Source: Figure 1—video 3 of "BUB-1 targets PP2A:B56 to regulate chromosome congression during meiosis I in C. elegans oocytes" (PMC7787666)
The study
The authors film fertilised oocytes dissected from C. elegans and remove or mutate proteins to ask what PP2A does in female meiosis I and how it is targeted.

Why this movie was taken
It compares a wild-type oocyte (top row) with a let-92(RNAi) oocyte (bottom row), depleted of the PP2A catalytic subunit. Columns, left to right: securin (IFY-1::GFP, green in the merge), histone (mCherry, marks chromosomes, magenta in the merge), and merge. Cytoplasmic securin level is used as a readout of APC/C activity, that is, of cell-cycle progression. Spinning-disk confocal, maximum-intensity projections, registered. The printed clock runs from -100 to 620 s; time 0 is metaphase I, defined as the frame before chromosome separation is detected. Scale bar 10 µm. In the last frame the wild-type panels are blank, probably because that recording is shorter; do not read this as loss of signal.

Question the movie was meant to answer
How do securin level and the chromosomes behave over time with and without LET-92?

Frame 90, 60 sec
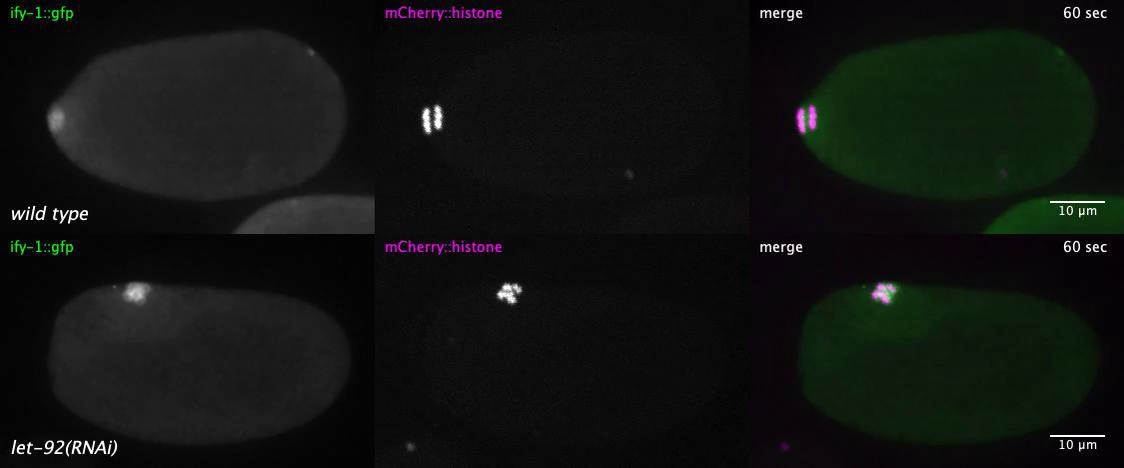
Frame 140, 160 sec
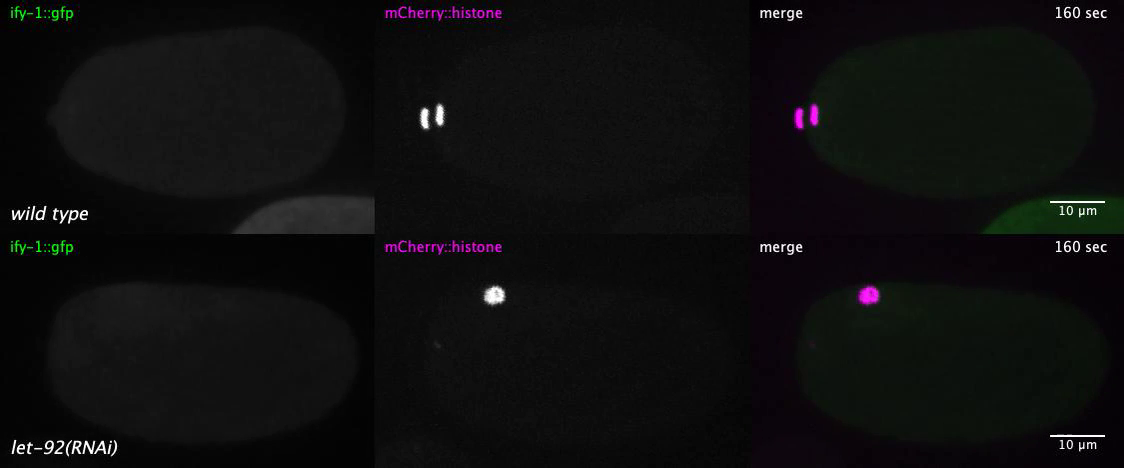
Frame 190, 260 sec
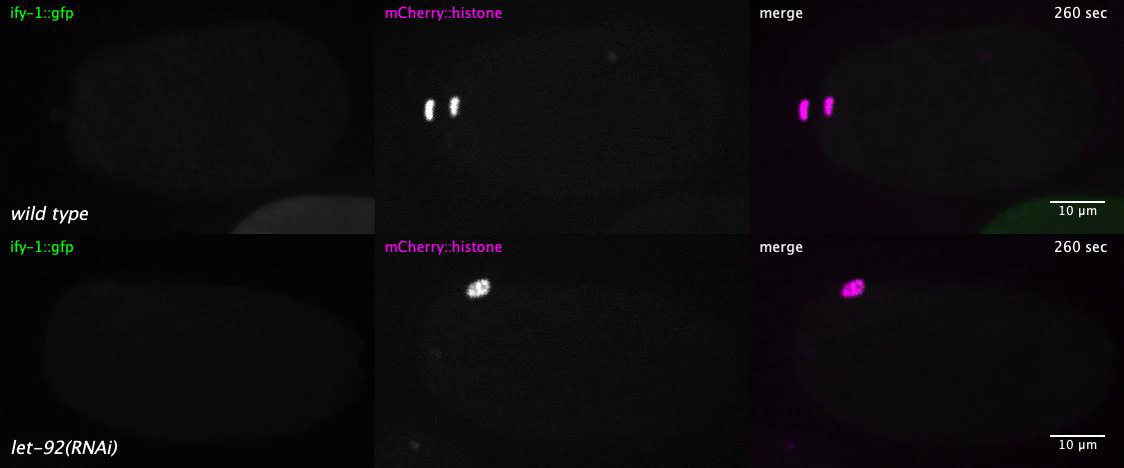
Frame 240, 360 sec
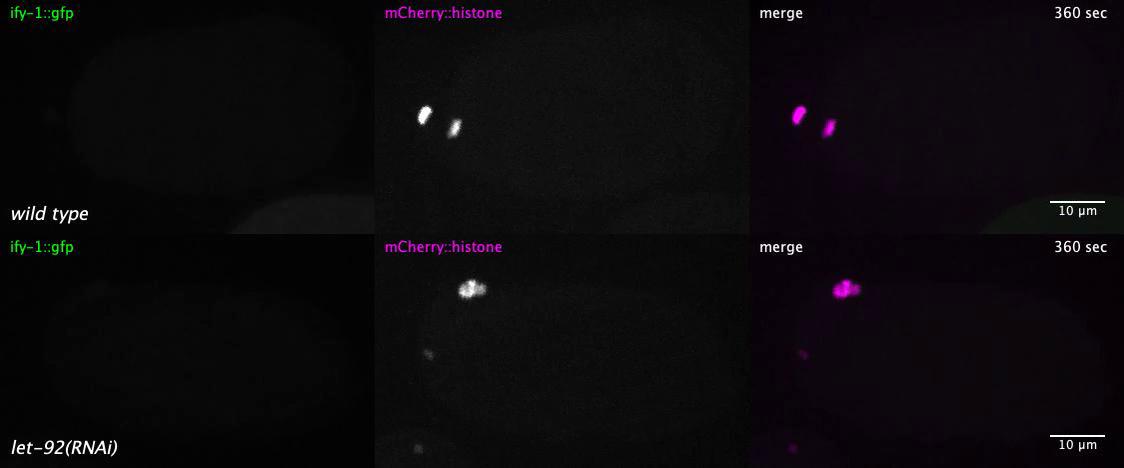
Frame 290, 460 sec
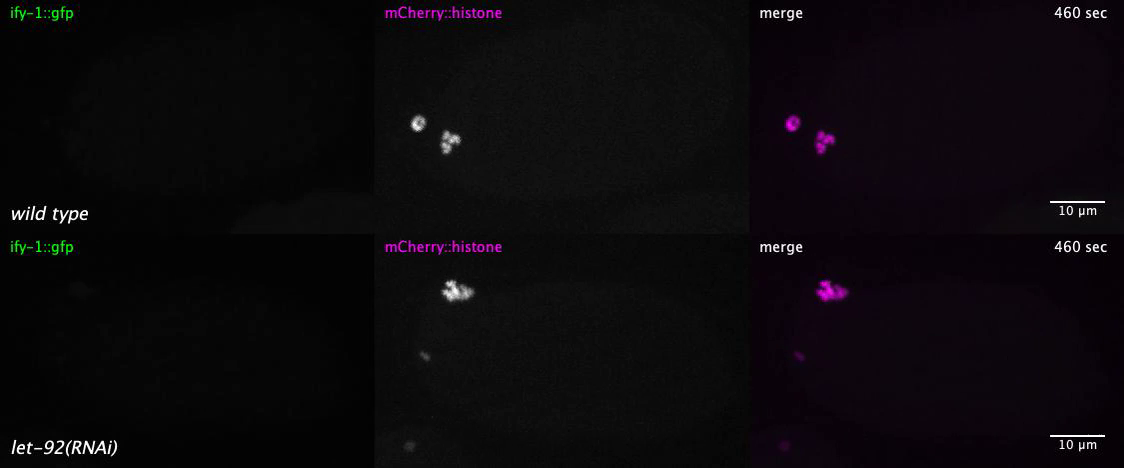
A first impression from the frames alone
The depleted chromosomes go through a clump-then-loosen cycle without segregating, roughly in step with the wild type. Seen: the let-92(RNAi) chromosomes pull into one round mass by 120-160 s, while the wild-type sets also become more compact. The mass becomes lobed from about 300-420 s and opens into many small bodies by 600-620 s. The wild-type inner set loosens abruptly at 380 s. Inference: anaphase-like clustering and its release may be driven by the cell-cycle clock acting on chromosome surfaces or short microtubules, and may not need a bipolar spindle or PP2A. The depleted oocyte loosens more slowly and less abruptly, so release could be partly PP2A-dependent.

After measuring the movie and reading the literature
Unsegregated chromosomes bunch up, then spread again
In worm eggs depleted of the phosphatase PP2A the chromosomes fail to separate and draw into one mass, and in the two filmed eggs followed long enough they later spread into separate bodies, most likely because the egg goes on to its second meiotic division, as already described in other spindle-defective worm eggs.

In a wild-type worm oocyte the homologous chromosomes part in anaphase I, one set leaves in the polar body, and the other loosens and goes straight on to meiosis II. The question was whether chromosomes that never part, because PP2A is depleted, still tighten and loosen. The tests that would settle the cause (3D volume, blocked APC/C, removed microtubules, a meiosis II marker) cannot be made from these movies, so what follows on cause is inference.

The behaviour is real. In this let-92(RNAi) oocyte the cluster outline shrinks from 20.8 µm² at time 0 to 12.7 at 120 s, stays near 13 to 320 s, and widens to 25.6 by 620 s. Clumping is seen in 4 of 4 let-92 oocytes and re-opening in 2 of 2 filmed long enough. In the wild type the inner set breaks into bodies at 380-400 s and the polar-body set does not.

Several measurements cut against the first reader's wording. In 2 of 4 oocytes most of the shrinkage comes before printed time 0, so some of it is gathering before anaphase. Wild-type sets tighten clearly in the main movie but barely in video 2. The slow release is not general: one oocyte is slow, the other abrupt. Microtubules are not shown to be dispensable, since tubulin surrounds the mass and CLS-2 lies inside it.

The best clue to the release is in one oocyte: between 440 and 500 s the mass opens as CLS-2 passes from a central star to rings round single bodies, and the wild-type inner set starts the same rise by 400 s. Together with near-normal securin loss, this favours an oocyte that goes on to meiosis II without segregation, at about 75%.

The paper states that chromosomes collapse into a small area in anaphase. Its supplements picture later opening, at 660 s after paa-1(RNAi) and 500 s after let-92(RNAi), without comment in the passages I searched. The cycle is known elsewhere: Muscat and colleagues filmed monopolar oocytes whose chromosomes move in, stay, then move out and in again in meiosis II, and Schlientz and Bowerman take visible separation of chromosomes as the start of meiosis II in oocytes that failed to segregate. What is left as new is a timing curve from two oocytes. I score it low.

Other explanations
1. Late prometaphase congression, not anaphase, makes the clump. For: most shrinkage precedes zero in 2 of 4 oocytes (videos 1, 4). Against: main and video 2 shrink mostly after zero, and in main bodies fuse to one smooth mass as securin falls. About 15% as main cause; likely a contributor. It does not explain the re-opening.
2. Rotation or focus. For: 2D partial projections; video 2 dims. Against: both axes shrink in main, bodies stay fused over 200 s, 4 of 4 oocytes. About 5%.
3. Inward microtubule force, as in monopolar anaphase. For: tubulin and CLS-2 at the mass; published monopolar behaviour. Compatible with the main reading; about 60% that it contributes; untested.
4. Chromosome-surface clustering (Ki-67 or BAF-like). No evidence either way; about 20% that it contributes.
5. Release is PP2A-dependent, hence slow. For: main let-92 spreads over 340-620 s while the wild type splits sharply at 380 s; video 4 opens about 60-80 s after its wild type. Against: main loosening starts at 340 s, earlier than wild type, and video 4 is abrupt (460-500 s). One slow, one abrupt of 2. About 8%.
6. Bleaching or light damage. For: late histone peak falls 240 to 168. Against: video 4 bodies gain CLS-2 rings as they open. About 3%.

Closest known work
Nearest: PMC4481507 (Muscat 2015; passages opened). In klp-18(RNAi) monopolar oocytes six bivalents move in at anaphase I, polar body extrusion mostly fails, and the behaviour repeats in meiosis II with 12 separated chromosomes moving out and then in. Same: gather, stay together, spread. Differs: PP2A present, clear monopole.
PMC7571700 (Schlientz & Bowerman 2020; passages opened): cls-2 oocytes lack bipolar spindles, chromosomes form a small cluster and fail to segregate; visible separation of the remaining chromosomes defines meiosis II onset. Differs: gene removed.
PMC5614648 (KLP-15/16; passages opened): disorganised array shrinks, then chromosomes separate into masses. Differs: segregation recovers.
PMC11222656 (Ran/tubulin; passages opened): chromosomes kept after failed polar body join the meiosis II spindle. Differs: chromosomes had segregated.
PMC8786303 (Ki-67 review): title and opening only.
Left as new: only the area-versus-time curve and the timing of re-opening in PP2A-depleted oocytes, from two oocytes.

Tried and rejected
'In step' with wild type: rejected. Clumping relative to printed zero varies from before -30 s (video 1) through 0-20 s (video 4) and 120 s (main) to 120-160 s (video 2). Zero is 'frame before separation', poorly defined when nothing separates.
Counting bodies to prove homologues came apart: rejected; local maxima are already 9-11 at most times before anaphase.
Summed histone brightness as compaction: rejected for saturation.
Automatic tracking of the main wild-type inner set: failed (jumped to the outer set); zooms used instead.
Late securin return: not claimed, near the grey-level step.
bub-1(RNAi) as a generic control: it segregates and both rows are printed 'wild type', so not a clean test.

